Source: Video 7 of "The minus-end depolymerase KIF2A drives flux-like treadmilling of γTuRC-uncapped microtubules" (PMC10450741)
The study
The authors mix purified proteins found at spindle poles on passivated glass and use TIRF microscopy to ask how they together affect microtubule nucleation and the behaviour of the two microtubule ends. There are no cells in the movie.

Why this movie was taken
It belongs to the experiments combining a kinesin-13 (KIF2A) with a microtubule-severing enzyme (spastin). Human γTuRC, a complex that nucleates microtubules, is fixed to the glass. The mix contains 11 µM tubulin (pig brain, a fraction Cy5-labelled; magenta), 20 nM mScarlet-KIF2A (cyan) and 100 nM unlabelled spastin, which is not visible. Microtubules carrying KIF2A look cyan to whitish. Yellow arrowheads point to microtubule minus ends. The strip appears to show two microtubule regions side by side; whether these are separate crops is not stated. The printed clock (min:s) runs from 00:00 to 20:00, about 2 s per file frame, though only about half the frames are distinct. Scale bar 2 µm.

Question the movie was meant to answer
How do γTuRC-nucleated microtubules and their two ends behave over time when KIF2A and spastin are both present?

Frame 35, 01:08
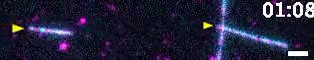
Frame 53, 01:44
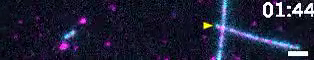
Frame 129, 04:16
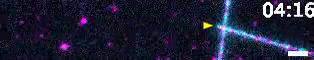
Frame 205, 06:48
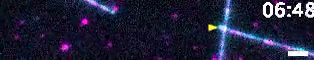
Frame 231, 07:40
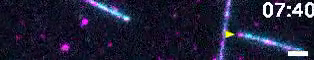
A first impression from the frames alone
Minus ends shorten in two modes: burst-like collapse on one filament, slow decelerating loss on another. Frames: both marked minus ends hold at first. The shorter filament then loses polymer in bursts of about 11 µm/min separated by a stall. The longer one recedes at about 2.5, then 1, then 0.5 µm/min. The burst rate falls in the range of plus-end catastrophes in this same movie (about 11-30 µm/min). Known: companion movies with KIF2A but no spastin show only about 0.1-2 µm/min. Inference: the bursts may be true minus-end catastrophe through lattice already weakened by spastin, with stalls at sounder stretches, while the slow mode is KIF2A working on intact lattice. The slow mode's deceleration also suggests that rate depends on lattice age or motor supply. Caveats: only two filaments, and the fast one was pivoting, so a free end leaving the shallow illumination could exaggerate its loss.

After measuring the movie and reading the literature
Freed microtubule minus ends shrink at uneven speeds
After release from their nucleating cap, one of two microtubules lost its minus end in a fast burst and the other lost it slowly with a steady slowdown, and the same paper already describes such uneven loss without the severing enzyme, so these two filaments are not evidence for enzyme-weakened microtubules.

What could not be tested comes first: no movie compares KIF2A alone with KIF2A plus spastin in the same γTuRC assay, and spastin is invisible. The cause of the fast mode is therefore inferred.

Two microtubules in this movie are held at their minus ends by γTuRC and then let go. One collapses fast; the other recedes slowly and slows further. Both are in the pixels. The short filament's minus end is static for a minute, then retreats at 10.6-11.5 µm/min for about 20 s, pauses and retreats again. Its length falls at 8.4 µm/min while its plus end still advances, so most of the movement is real loss. In this first burst the tubulin signal is even to the tip, so the end is not tilting out of the light. The second burst rests on three points from a swinging, dimming fragment, and I would not build on it. The long filament loses about 2, 1.5, 0.66 and 0.43 µm/min in turn, and stationary lattice speckles show erosion, not sliding.

That spastin has weakened the lattice is not supported. In Video 3, with 20 nM KIF2A and no spastin, 1 of 4 marked minus ends jumps from about 1 to 18-24 µm/min on a straight axis. Caveats: this is read from the authors' arrow late in its track, the filament dims by eye, tubulin is higher, and the other three ends stay below 4.5 µm/min. Video 5, without spastin, shows no burst (0 of 1). With spastin, the one new minus end in Video 6 recedes at a steady 0.8 µm/min. So a fast phase can occur without spastin and a spastin-cut end can be slow; frequencies, at 1 of 3 with and 1 of 5 without, say nothing.

The paper already reports the behaviour. Its text describes slow minus-end loss with occasional rapid phases, and the Fig. 3B legend calls the process heterogeneous and marks fast phases, all without spastin. Figure 5C prints stills of these two filaments, and its kymographs under spastin include one stop-and-go release and one that slows almost to a halt. The long filament's speeds fit the spread at 20 nM KIF2A in Fig. 3C; the short one's burst exceeds those whole-track averages.

What remains open is small. The slowing is unexplained: early on it fits dependence on filament length, later it does not. KIF2A at the tips could not be judged because of arrow bleed. Whether spastin alters how often bursts happen is untested. The finding is real, ordinary for this system and reported by the authors.

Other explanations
1) Catastrophe through lattice weakened by spastin, with stalls at sounder lattice (first reader). About 0.15 as main cause. For: spastin present; with KIF2A it severs about 7% of microtubules along the lattice; 1 of 3 minus ends seen with spastin bursts against 1 of 5 without, a difference that means nothing at this size. Against: fast phases without spastin in Video 3 and Fig. 3B; slow loss at a spastin-cut end; no gap or dim patch seen by eye ahead of the end. Direct test not possible here.

2) Optical: a free end leaving the evanescent field. About 0.05 for the first burst, 0.5 for the second burst and final loss. For: the filament pivots and the last fragment fades. Against for the first: signal even to the tip, in-plane angle 3 to 18 degrees, length and summed signal fall together.

3) Slowing from falling motor supply or younger lattice. About 0.25 as contributor. For: smooth slowing over three minutes; early on, rate fell from 2.1 to 1.6 µm/min while length fell from at least 6.8 to 2.8 µm, as length-dependent supply predicts. Against supply: afterwards length rose from 2.75 to at least 5 µm while the rate dropped further, to 0.66 then 0.43 (the plus end is hidden by the scale bar after about 568 s). Lattice age untested; n = 1, though one long kymograph in Fig. 5C also slows.

4) Sliding, not loss. Excluded for the long filament by stationary speckles; at most 10-15% for the short one.

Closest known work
PMC10450741 (opened, source; the nearest): same mix of slow and fast minus-end loss at 20 nM KIF2A without spastin; differs in tubulin concentration and seed origin. Left over as new: only whether spastin changes burst frequency or speed, untested.
PMC10940162 (opened in passages): γTuRC release by CAMSAPs in vitro, where freed minus ends are scored by their growth and are stabilised; no KIF2A or spastin bursts in the passages read.
PMC13229199 (abstract only): spastin nanodamage is repaired with GTP-tubulin islands that promote rescue.
PMC7423891 (abstract only): GMPCPP-tubulin islands alter depolymerisation kinetics; relevant only to the slowing.

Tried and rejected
- KIF2A at the tips, which partly went against the authors' account: the long filament's slow minus tip looked KIF2A-poor (green/red 0.75-0.85 versus 1.1-1.8 further in), though they report accumulation in slow phases. In the two frames after the yellow arrow is gone the tip is KIF2A-rich (1.7 at 3 px), so arrow and colour-compression bleed cannot be excluded. No claim made.
- Short filament tip: no KIF2A accumulation during the first burst (0.96 versus about 0.88 in the lattice) but none before it either (about 1.0), so loss of KIF2A as trigger is not shown.
- Length-dependent motor supply for the slowing: fits early, fails later.
- Rate over 430-472 s: edge-finder jump at the crossing filament.

